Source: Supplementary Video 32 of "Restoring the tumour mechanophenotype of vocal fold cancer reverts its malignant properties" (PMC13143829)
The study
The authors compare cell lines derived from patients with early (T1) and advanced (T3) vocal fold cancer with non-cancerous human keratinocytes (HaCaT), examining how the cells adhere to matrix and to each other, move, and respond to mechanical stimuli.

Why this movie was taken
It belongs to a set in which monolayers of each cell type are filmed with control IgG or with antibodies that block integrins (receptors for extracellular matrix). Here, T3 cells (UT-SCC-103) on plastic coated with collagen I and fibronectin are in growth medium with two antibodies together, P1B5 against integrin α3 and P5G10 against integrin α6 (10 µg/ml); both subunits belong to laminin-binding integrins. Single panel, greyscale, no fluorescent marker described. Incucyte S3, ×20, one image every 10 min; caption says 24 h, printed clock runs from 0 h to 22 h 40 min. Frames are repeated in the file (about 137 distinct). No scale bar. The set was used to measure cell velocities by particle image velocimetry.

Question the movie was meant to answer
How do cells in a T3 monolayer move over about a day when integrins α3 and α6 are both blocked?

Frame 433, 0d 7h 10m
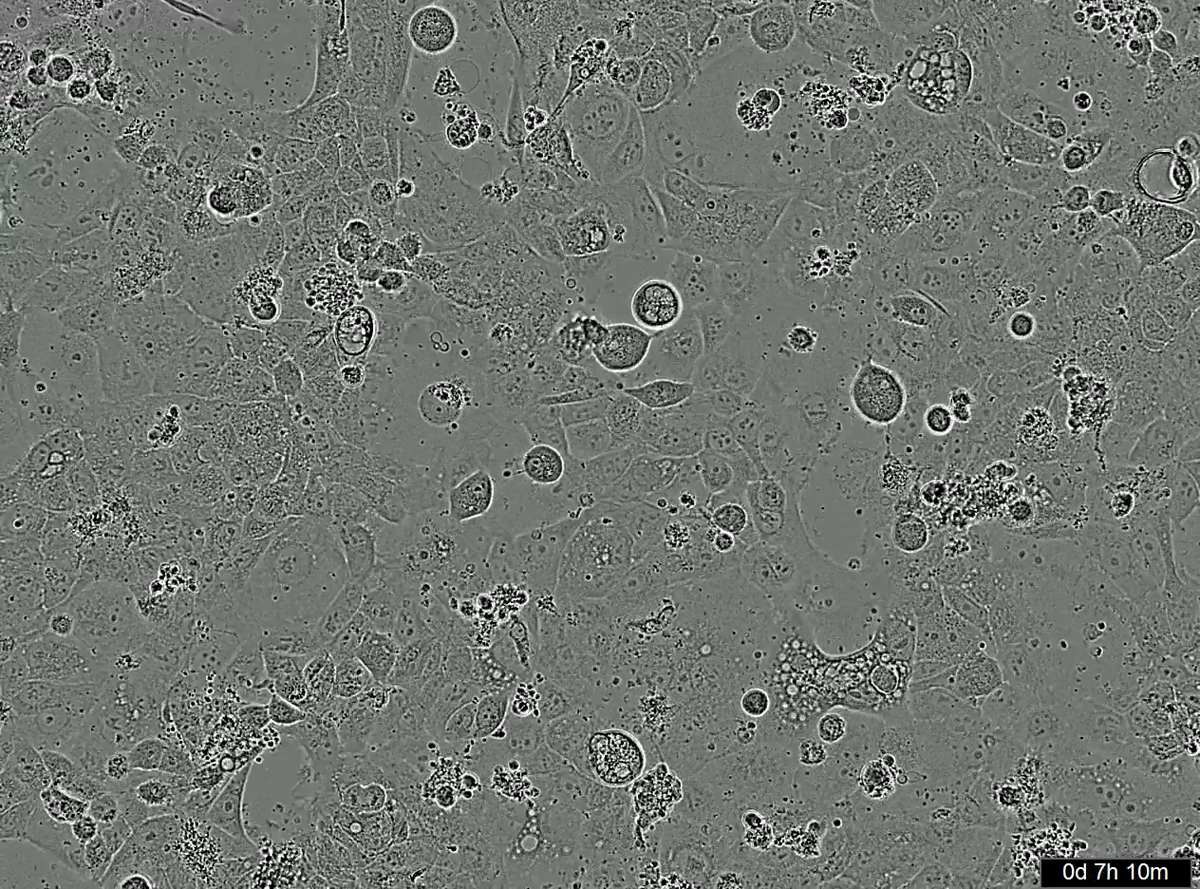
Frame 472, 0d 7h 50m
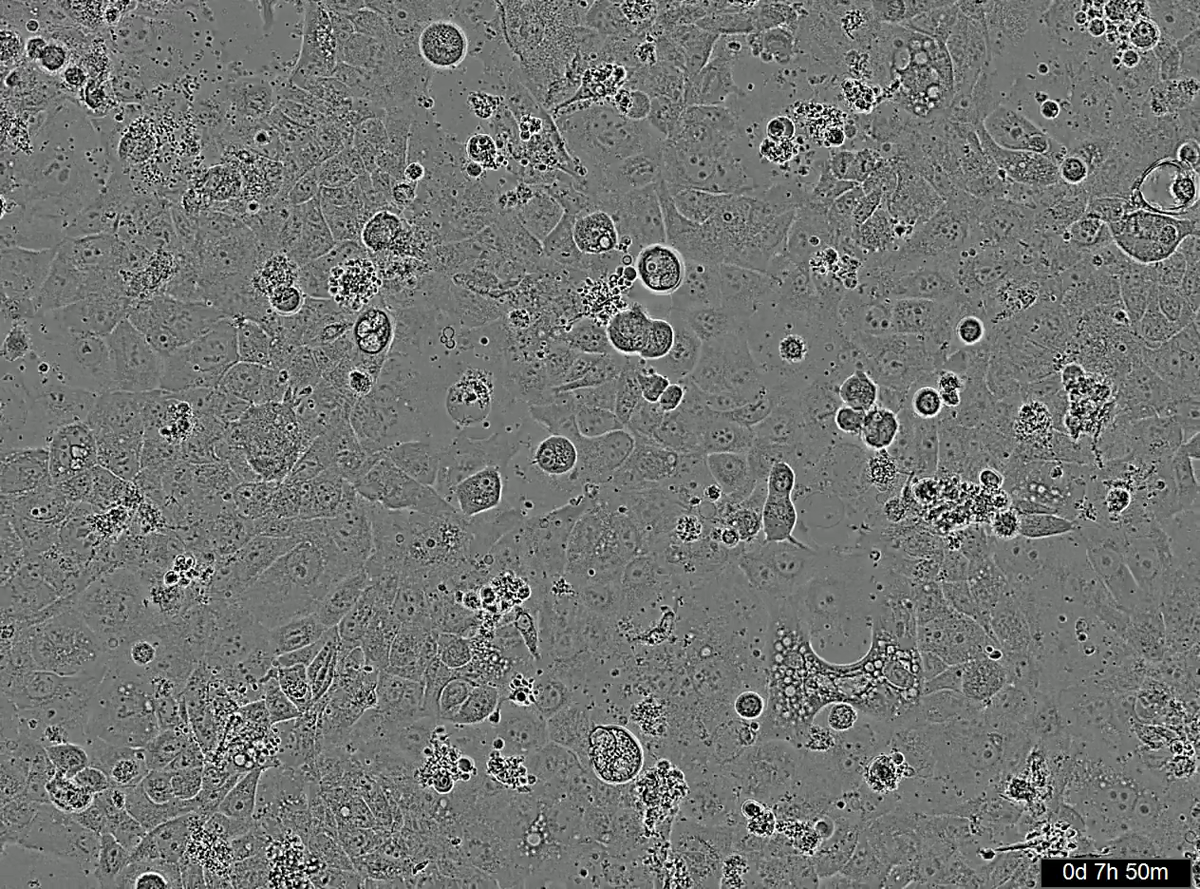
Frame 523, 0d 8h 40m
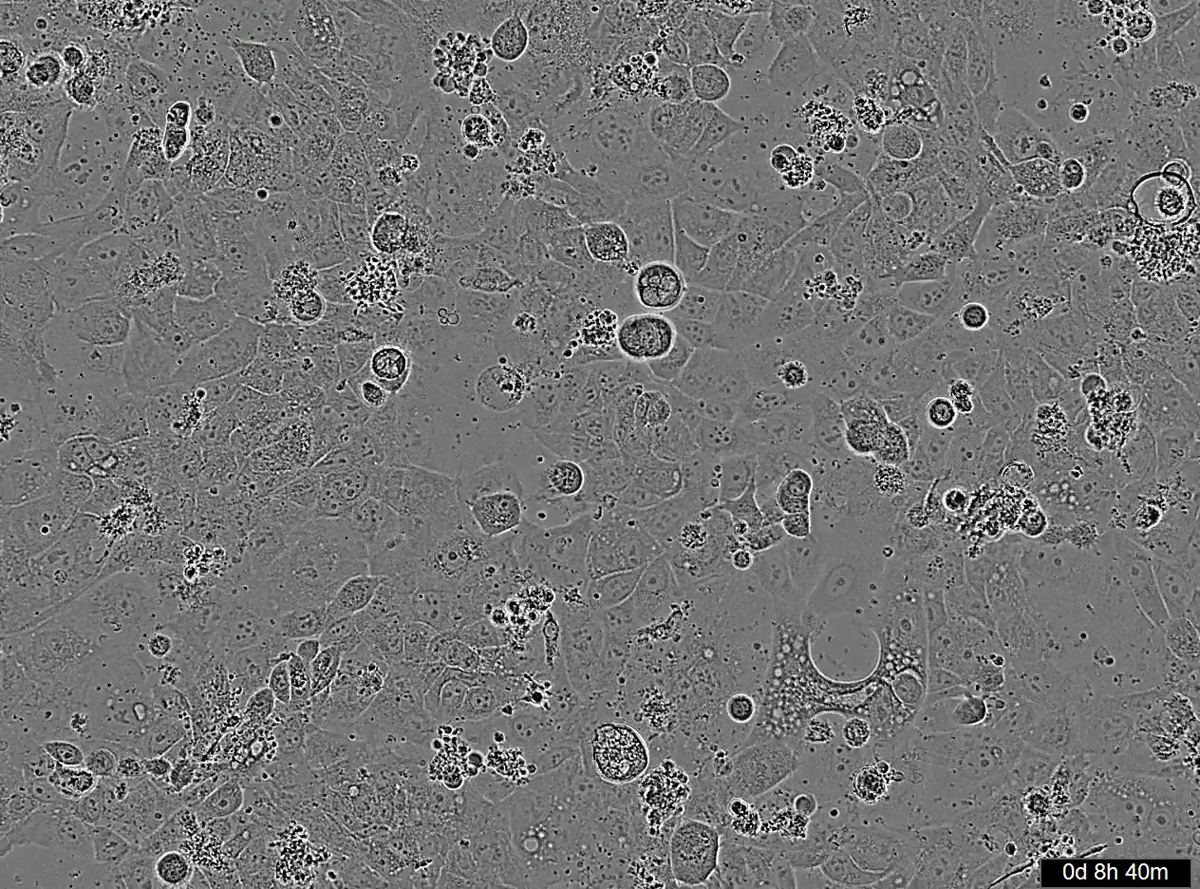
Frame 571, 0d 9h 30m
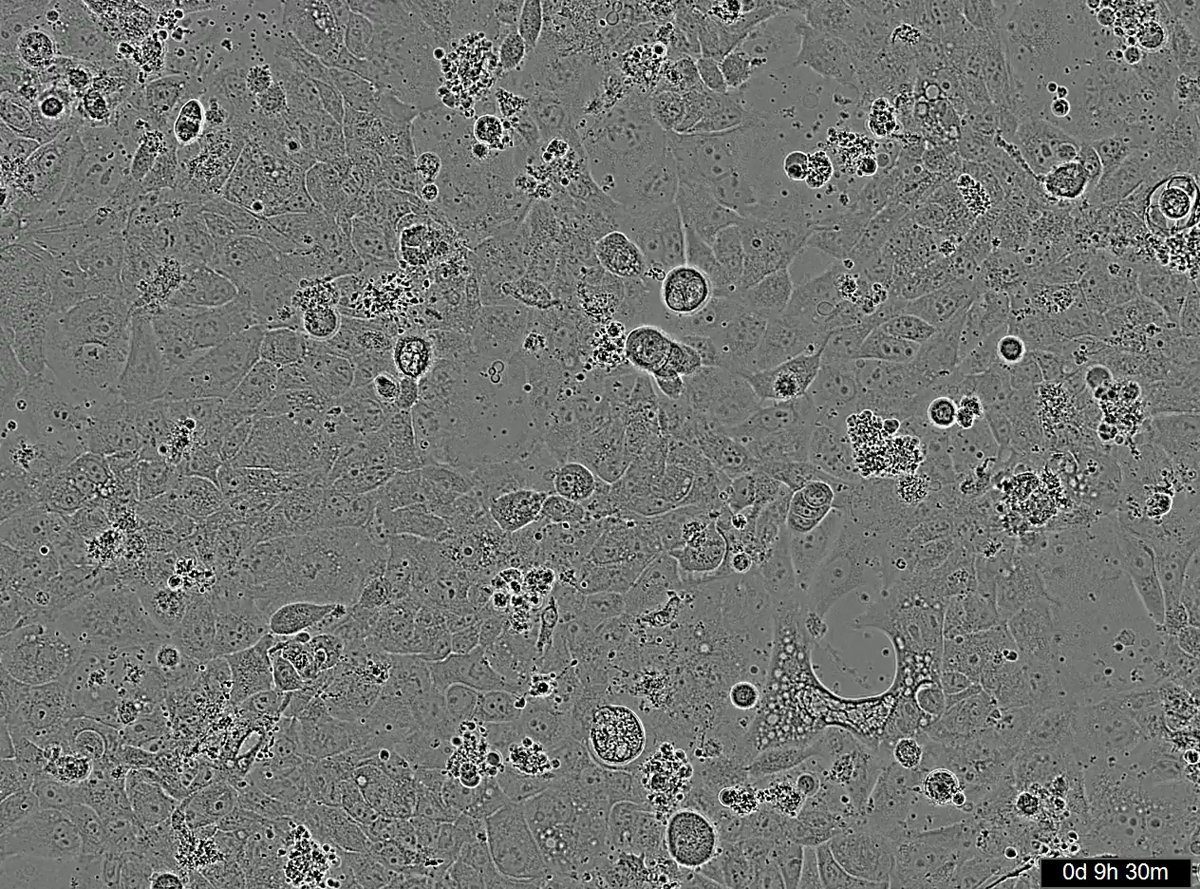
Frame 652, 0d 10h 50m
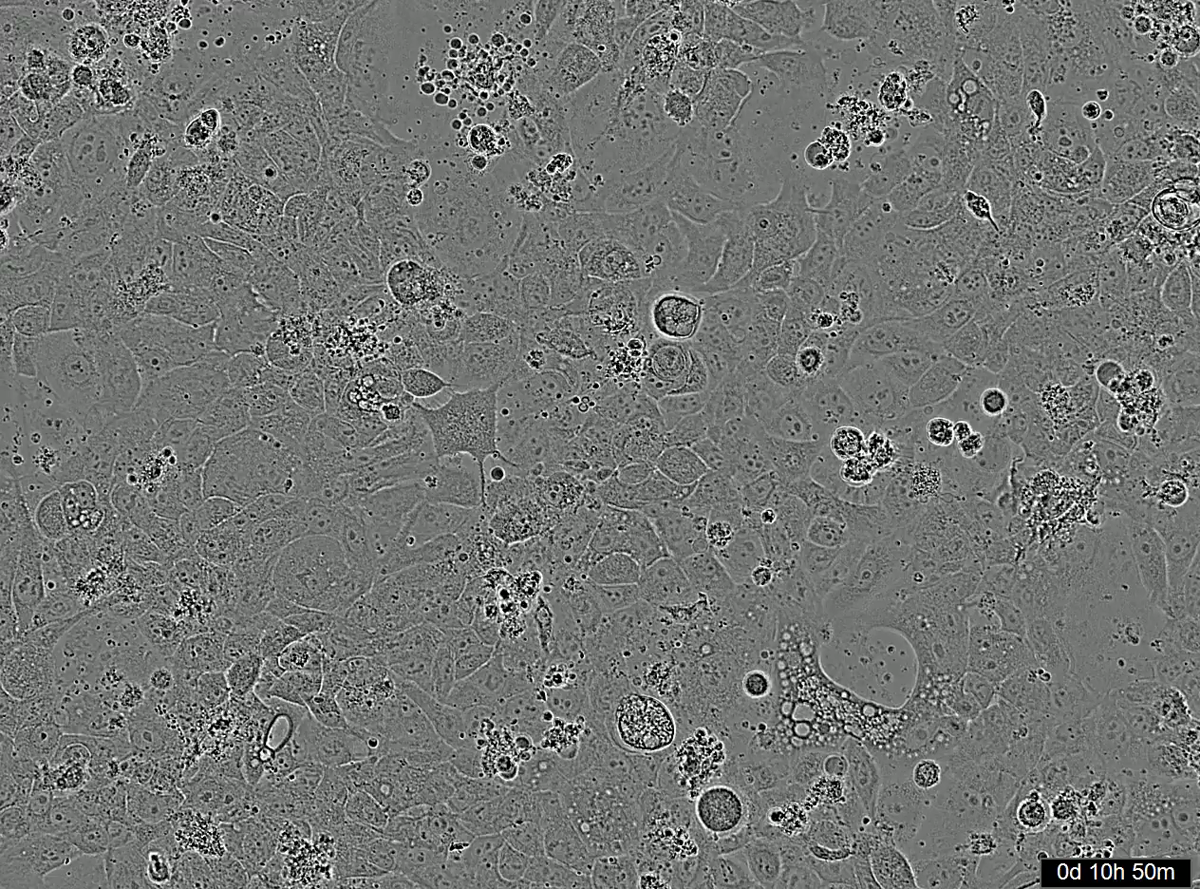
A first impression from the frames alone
Cell-in-cell structure traced to a recent division, with a shrunken core that persists. Seen: a vesicle-filled cell divides, its daughters stay pressed together, and by 10 h 50 min a round body lies within concentric outlines. The inner body turns granular by 15 h 30 min and is a dense core in a clear space by about 17 h. That core is still there at 22 h 40 min, and its host shows no division. Established: entosis can follow mitosis in carcinoma cells, and weakened matrix adhesion is a known entosis trigger. Inference: the daughters' slow respreading may have allowed one to enter the other or a neighbour, and partial blockade of matrix grip could favour this. The core lasting for hours suggests slow or stalled late digestion. The antibody link is speculative, because only one well-traced case is followed.

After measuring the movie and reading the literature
A cancer cell enclosed alive, then digested
In one traced case in a sheet of throat-cancer cells, a live rounded cell ends up inside another cell soon after a nearby division, changes abruptly about seven hours later and shrinks to a lasting remnant; this fits the known course of entosis, and nothing shows the antibodies caused it.

What could not be tested comes first: there is no membrane label or optical section, no candidate in another movie was followed in time, and the source paper's figure images could not be shown. The account below is one structure, traced in one movie.

A vesicle-rich T3 cell rounds up and divides at about 7 h 20 min, pressed against two small rounded neighbours that bleb at about that time. Ten minutes later the left half is a striped oval sunk into a darker crescent. By 8 h 20 min one smooth outline encloses everything. As the cluster respreads, the right daughter appears to leave as a separate nucleated cell, while a round cell with its own nucleolus remains enclosed in a host whose nucleus is pushed to the edge.

The inner cell looks intact for hours and then changes between two consecutive images: its texture rises from about 35 to 56 at 15 h 20 min while the background stays steady. The texture later returns to 35-38, so the inference of death rests mainly on what follows: the body shrinks inside a clear vacuole by 16 h 30 min and persists as a dense core to the end, with the host undivided. No apoptotic fragmentation is seen. I infer entosis; the mechanism is untested.

Two parts of the first reading are weakened. The inner cell is probably not the sister, because the right daughter can be followed outside, though another division beside it leaves doubt. A rounded neighbour may have entered the new daughter, or a daughter may have sunk into a flat neighbour. The cluster's silhouette did not grow, and the neighbours were small and blebbing, which counts against the first option. Second, the lasting core does not suggest stalled digestion: in adherent A431 and MCF7 cells the stages last about 1, 7, 3, 3 and more than 24 hours.

The antibody link is unsupported. Untraced still-image candidates appeared in 5 of 5 other movies, including three in T3 IgG at 22 h against three here. These single tiles give no rate. In another epithelial line, depleting integrin β1 did not cause adherent cell-in-cell formation, and entosis tied to mitosis occurs spontaneously in some cancer lines.

The paper uses these movies for velocity analysis, and its text gave no passage on entosis or cell-in-cell structures. Such structures are already prognostic in head and neck squamous cancer. This is a well-filmed example of a known process; the one open feature is whether a newly divided daughter was the host. Labelling with z-sections, and tracing every event in IgG and blocked wells, would settle it.

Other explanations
1. One cell lying on another (8%): against, a vacuole-bounded corpse that stays with the host nucleus for 6 h; not excluded without z-sections.
2. A single cell with a vacuole (2%): against, a separate nucleolus inside the ring for hours.
3. Engulfment of an already dying cell (5%): debris lies alongside, but the inner cell looks intact until 15:10.
4. Integrin α3/α6 blockade as cause (about 10% that it contributes measurably): untested here; still candidates occur in IgG (3 in 1 tile) and the other T3 movies. This movie had the highest single tile (4) and α6 the lowest (1), so a modest effect is not excluded. In 16HBE monolayers β1-integrin depletion did not induce adherent cell-in-cell formation.
5. Stalled digestion (about 5%): a 6 h remnant is ordinary against a published final stage of >24 h.

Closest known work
Nearest: PMC5624876 (Garanina 2017, opened, passages read). Same: adherent A431 and MCF7, crescent host nucleus, stages of about 1, 7, 3, 3 and >24 h, host flattening around a lasting remnant. Differs: no traced division or antibody.
PMC5505699 (Durgan 2017, opened, passages read). Same: entosis in adherent cells during or shortly after mitosis, including one daughter invading the other, and constitutive events in MCF7 and HCT116; shrinking corpse. Differs: the mitotic cell is the invader; β1-integrin loss did not cause it.
PMC7563411 (review, opened, passages read): cell-in-cell structures are prognostic in head and neck squamous carcinoma.
PMC7822940 (opened, passages read): vacuole acidification, entotic versus apoptotic inner death.
PMC9816111 (not opened): entosis-like process in dividing cells.
Left as new: one filmed case in a vocal fold cancer line, and the unproven possibility that a new daughter was the host.

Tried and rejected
- Size bookkeeping for a third body in the 7:20-8:30 cluster: the silhouette did not grow over that period, and lobe radii at 7:40-7:50 were inconsistent. It counts mildly against a third body and proves nothing.
- Automatic core size, centre and SD: captured the vacuole or wandered; discarded.
- Inner-ring radius before 14 h: jumped between rings (17-25 px); not used.
- Tracing an IgG candidate and viewing the last three coded tiles: picture limit.
- Reading 7:10-7:20 as two cells, not a division: the nuclear outline seen to 6:40 is lost by 6:50-7:00 before two lobes appear, and a nearby cell also goes from rounding to division in about 20 min, so division is likelier.

